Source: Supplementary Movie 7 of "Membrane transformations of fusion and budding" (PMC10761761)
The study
The authors review live super-resolution (STED) imaging of exocytosis and endocytosis, mainly in cultured bovine adrenal chromaffin cells, whose vesicles are about 200-1500 nm wide. Exocytosis is usually triggered by a 1-s depolarization through a whole-cell patch pipette.

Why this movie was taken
To follow the plasma membrane and vesicle contents together at the bottom of a chromaffin cell. Green is PH-G, a fluorescent PH domain that binds PtdIns(4,5)P2 and labels the cytosol-facing leaflet of the plasma membrane; it can spread into membrane that becomes continuous with that leaflet. Magenta is FFN511, a fluorescent false neurotransmitter preloaded into vesicles, so it reports their contents. Panels, top to bottom: green, magenta, merge. Each is a single XZ (side-view) plane; the cell interior is above the bottom membrane, with a thin layer of bath and the coverslip below. Frame width 1.2 µm. Playback is 2 times real time; the frame interval is not stated and no clock is printed.

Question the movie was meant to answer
How do the membrane outline and the vesicle contents change over time at this site, and how do the two signals relate?

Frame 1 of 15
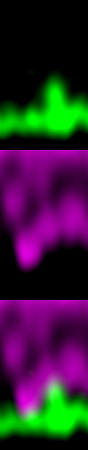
The bottom of a chromaffin cell is where large catecholamine vesicles dock and, when calcium enters, fuse through SNARE-driven pore opening. Release of contents and remodelling of the membrane are separable: a pore can open and close again, dilate, or let the vesicle collapse or shrink into the surface, and endocytosis then retrieves membrane. The two probes separate these steps. FFN511 should fall when a vesicle discharges through its pore, whereas PH-G should spread from the PtdIns(4,5)P2-rich plasma membrane onto a vesicle's cytosolic face once the two are continuous, outlining it as an Ω-shaped profile.

At this moment a vesicle loaded with FFN511, roughly 0.3 µm across, sits at the plasma membrane, its lower edge overlapping the PH-G layer. It still holds its contents, and no PH-G rim encloses it, so it appears docked and not yet fused; a very narrow pore just opened cannot be excluded. Other loaded vesicles crowd the cytoplasm deeper in.

Beside the docked vesicle, the plasma membrane already projects into the cell as a tapered, PH-G-rich peak without a visible lumen. Its tip overlaps the lower edge of a second loaded vesicle, so this vesicle too is in reach of the surface membrane. The peak is probably a fold or a narrow invagination, perhaps left by earlier fusion or endocytosis, though one side of a vesicle profile cut by this plane is also possible.

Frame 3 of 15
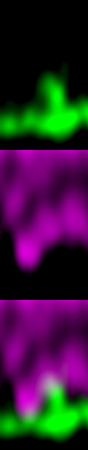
The docked vesicle stays loaded and shows no sign of fusion. Its FFN511 signal keeps about the same brightness and position, and no PH-G rim climbs around it. FFN511 is small enough to escape through a narrow pore, so this steady signal argues against the freshly opened pore I left possible earlier, though very slow leakage would not show yet.

Beneath the vesicle, PH-G patches brighten, fade and reappear at different spots from frame to frame. PtdIns(4,5)P2 can cluster and the probe binds reversibly, but this is no more than flicker in a thin optical slice, so I would not read it as a fusion site forming.

The neighbouring PH-G peak keeps its height but now has a slimmer stalk and a blunter tip leaning toward the docked vesicle. The fold may be bending, or a curved membrane may be drifting through the plane; it still shows no resolvable lumen. This change appears only in the latest frame, so it needs to persist before it counts as remodelling.

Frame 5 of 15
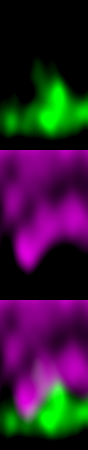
The docked vesicle remains loaded, so there is still no evidence of discharge. Its FFN511 holds within a few per cent and its lower end keeps its shape, so nothing suggests a pore opening there. The PH-G patch beneath it brightens and then falls by about 40% without disappearing, more of the flicker noted before.

The neighbouring PH-G projection is the mobile part. Its slim stalk broadens into a forked top, then becomes a bright slanted column with a fainter limb reaching deeper, along the flank of the second loaded vesicle that lies over the projection and next to the docked one. The earlier blunt, leaning tip therefore did not persist as a simple bend. The limb may be part of a fold or tubule entering and leaving this plane, or an early partial rim as PtdIns(4,5)P2-rich membrane starts to be shared with that vesicle. It encloses no clear lumen, and the second vesicle still holds all its FFN511, so neither fusion nor release is shown yet.

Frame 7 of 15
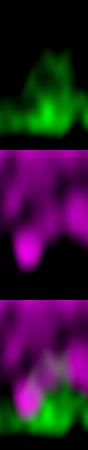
A vesicle-sized Ω-profile now appears beside the docked vesicle: PH-G closes into a ring about 0.5 µm across, connected to the plasma membrane by a bright stalk. It outlines the second loaded vesicle, the one lying over the earlier projection, so the limb is now better read as an emerging rim than as a simple fold.

The likeliest event is fusion of this vesicle, with PH-G spreading onto its membrane through the neck. Membrane sharing comes before release: when the ring first closes, the centre is clear of PH-G but still holds about 95% of its earlier FFN511, and one frame later about three quarters. A pore that is narrow at first would do this. So would hemifusion, in which only the cytosol-facing leaflets have joined and the contents stay in; this intermediate has been imaged in chromaffin cells (PMC9444071). Vesicle movement could also dim the signal, and inward budding or an older Ω drifting into the plane remains possible.

By the latest frame the rim is wider but fainter and incomplete. The profile may be enlarging, or partly leaving the plane. The docked vesicle keeps its FFN511, so any discharge is confined to its neighbour.

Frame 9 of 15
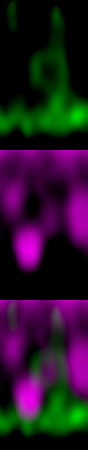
The fused vesicle now discharges, and a deeper one begins to follow, so release is sequential. FFN511 inside the Ω-profile drops abruptly to about a third of its starting level while the cytoplasm just deeper keeps all of its signal. One frame later the deeper area loses about half of its own. The docked and flanking vesicles stay bright, so neither step is bleaching or a change of focus. The first drop fits a pore opening or widening enough to empty the vesicle. The weak FFN511 left in the ring rises slightly in the latest frame, so it may be residue or blur from neighbours.

The membrane changes in step. PH-G first opens into two limbs around the lumen, then closes again into a ring about 0.5 µm across on a slimmer stalk. A curved wall shifting through the thin plane, or sparse probe, explains this better than lasting enlargement; one frame cannot show that the neck constricts.

As the deeper FFN511 falls, a PH-G spike reaches inward from the ring and an isolated streak appears deeper, on the docked vesicle's side. Together they bracket the area losing dye, so they are probably the first PtdIns(4,5)P2-rich membrane on a second vesicle fusing onto the first. Both are new, and a vesicle moving out of the plane could also lower the signal.

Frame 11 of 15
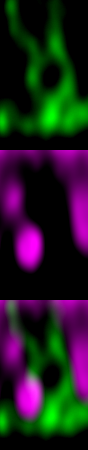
Fusion spreads deeper into the cell: a second vesicle probably fuses onto the Ω-profile, as in sequential compound exocytosis. PH-G extends from the ring as two limbs flanking a second, deeper dark compartment that runs out of view, so its full outline is unseen. The spike and streak have grown into these limbs, and the limb on the docked vesicle's side joins the ring only in the latest frame. The discharge that began in steps is now finished: the last FFN511 leaves the ring, and the deeper compartment, half emptied before, falls to about a tenth over most of its area and stays there.

Together, the PH-G spread and FFN511 loss suggest that PtdIns(4,5)P2-rich membrane and an exit path now reach the deeper compartment through the first. The docked vesicle even brightens slightly, arguing against general bleaching. No pore between the compartments is resolved, and vesicles leaving the plane or infolded plasma membrane remain possible.

The ring keeps a dark lumen above a brighter PH-G base, so the fused vesicle has not collapsed into the surface. It is wider than before, nearly 0.5 µm from rim to rim against about 0.37 µm, either real enlargement or a cut nearer its equator.

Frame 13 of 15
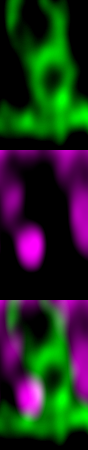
The two stacked compartments persist as separate vesicle-sized profiles, which strengthens the case for sequential compound fusion. PH-G now brightens into a broad wall between them, giving the deeper compartment a rounded floor, and its limbs begin to curve inward where it leaves view. FFN511 stays absent from both lumens, so neither shows refilling or replacement by a loaded vesicle.

The wall suggests that the two vesicles have not merged into one wide cavity. They may communicate through a neck too narrow to resolve, with PH-G labelling both apposed cytosolic faces, but separate PH-G-coated compartments would look similar.

The first vesicle keeps its Ω-like form without flattening into the surface. Its lumen narrows, then regains width but becomes hazier as the rim thickens; blur or a shifting wall could explain this, so shrinkage is unproven. The deeper compartment's outer limb also weakens near its base, probably plane or probe variation.

The docked vesicle remains loaded. PH-G overlaps the side facing the ring without enclosing it.

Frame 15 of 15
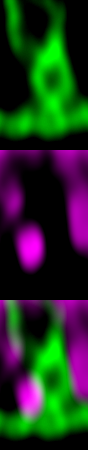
The stacked profiles hold to the end, consistent with sequential compound exocytosis in which the first fused vesicle persists and serves as the target for a second. FFN511 stays absent from both lumens, while the docked vesicle and the flanking vesicles remain loaded, so content loss stays local.

PtdIns(4,5)P2 probe keeps building up on the fused membranes. PH-G over the first compartment is now about four times its level when the deeper vesicle began to empty, while the plasma membrane to either side shows no comparable rise. This fits lipid and probe continuing to spread or being made there, though more of the wall coming into the plane would also brighten it. The rounded floor between the compartments becomes a bright peak on top of the ring. The deeper compartment's outer limb joins the ring, then keeps only a weaker bridge. A narrow neck between vesicles could sit there, but none is resolved.

The first lumen narrows to a slit and rounds up again, smaller and hazier. From rim to rim the profile is now about 0.37 µm wide, down from nearly 0.5 µm at its widest but close to its width when it first appeared. Modest shrinkage is possible, and blur from the brighter rim accounts for some of the haze, but there is no collapse. A PH-G base separates the lumen from the bath without a visible opening, so its pore is either too narrow to resolve or already closed; without a bath dye, these probes cannot tell which.

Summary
Chromaffin cells secrete by opening a fusion pore between a catecholamine vesicle and the plasma membrane. Once the two membranes are continuous, PtdIns(4,5)P2 can spread onto the vesicle, and PH-G then outlines it. Times are frame numbers, since the interval is unknown.

In frames 1-5 one FFN511-loaded vesicle stays docked, while a PH-G projection beside it, reaching a second loaded vesicle, changes from a peak to a column with a fainter limb. At frame 6 PH-G rings this second vesicle as an Ω-profile about 0.5 µm across, with about 95% of its FFN511 still inside. FFN511 there falls to three quarters at frame 7 and a third at frame 8, while the cytoplasm deeper in is unchanged. At frame 9 the deeper area loses half its FFN511 as a PH-G spike and streak appear around it. By frames 10-11 PH-G limbs flank this deeper compartment, and both are essentially empty. The arrangement lasts through frame 15, with PH-G building up on the first compartment, which keeps a lumen. The simplest account is sequential compound exocytosis: a deeper vesicle fuses onto the one already fused. The docked vesicle never visibly discharges.

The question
The movie answers this well for order, less well for mechanism. The membrane outline grows from a projection (1-5) into an Ω-profile (6-9), then into two stacked compartments (10-15). Contents leave in two steps: the first vesicle mostly between frames 6 and 8, the deeper one between 8 and 10. The signals are locally opposed, since FFN511 is lost where PH-G encloses a compartment, while the docked and flanking vesicles stay loaded, which argues against general bleaching. For the first vesicle, enclosure precedes most of the loss by one to two frames; for the deeper one, the first PH-G and the first loss coincide. The same order, first vesicle then second through it, has been described for this kind of recording (PMC9444071). Neither pore is resolved, the deeper outline leaves view, and one plane cannot fully exclude vesicle movement or infolded plasma membrane.

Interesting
First, the docked vesicle stays loaded while a deeper neighbour apparently fuses. Contact with the plasma membrane may not be enough for release, and a fused vesicle may be a favoured target. The retention is clear; the cause is a guess. Imaging SNAREs, Munc13 and local calcium at both vesicles could test it.

Second, the first compartment keeps its lumen after its contents have gone and a second compartment has joined it, although it narrows late on. In other chromaffin cell recordings many fused profiles persist, and disrupting actin makes more of them persist by impairing shrinkage into the surface (PMC5013665). Low local membrane tension, or a restrained pore, may therefore be the reason here. Persistence is fairly certain within this clip, the mechanism unknown. Imaging actin and tension, with a bath dye to report pore closure, would help.

Third, the first vesicle is ringed by PH-G before it loses much FFN511. It may pass through hemifusion, or open a pore that is narrow at first and then widens. The lag is only one or two frames, so my confidence is moderate for the delay and low for the cause. Faster volumetric STED with a bath dye and cargoes of different sizes could separate these.

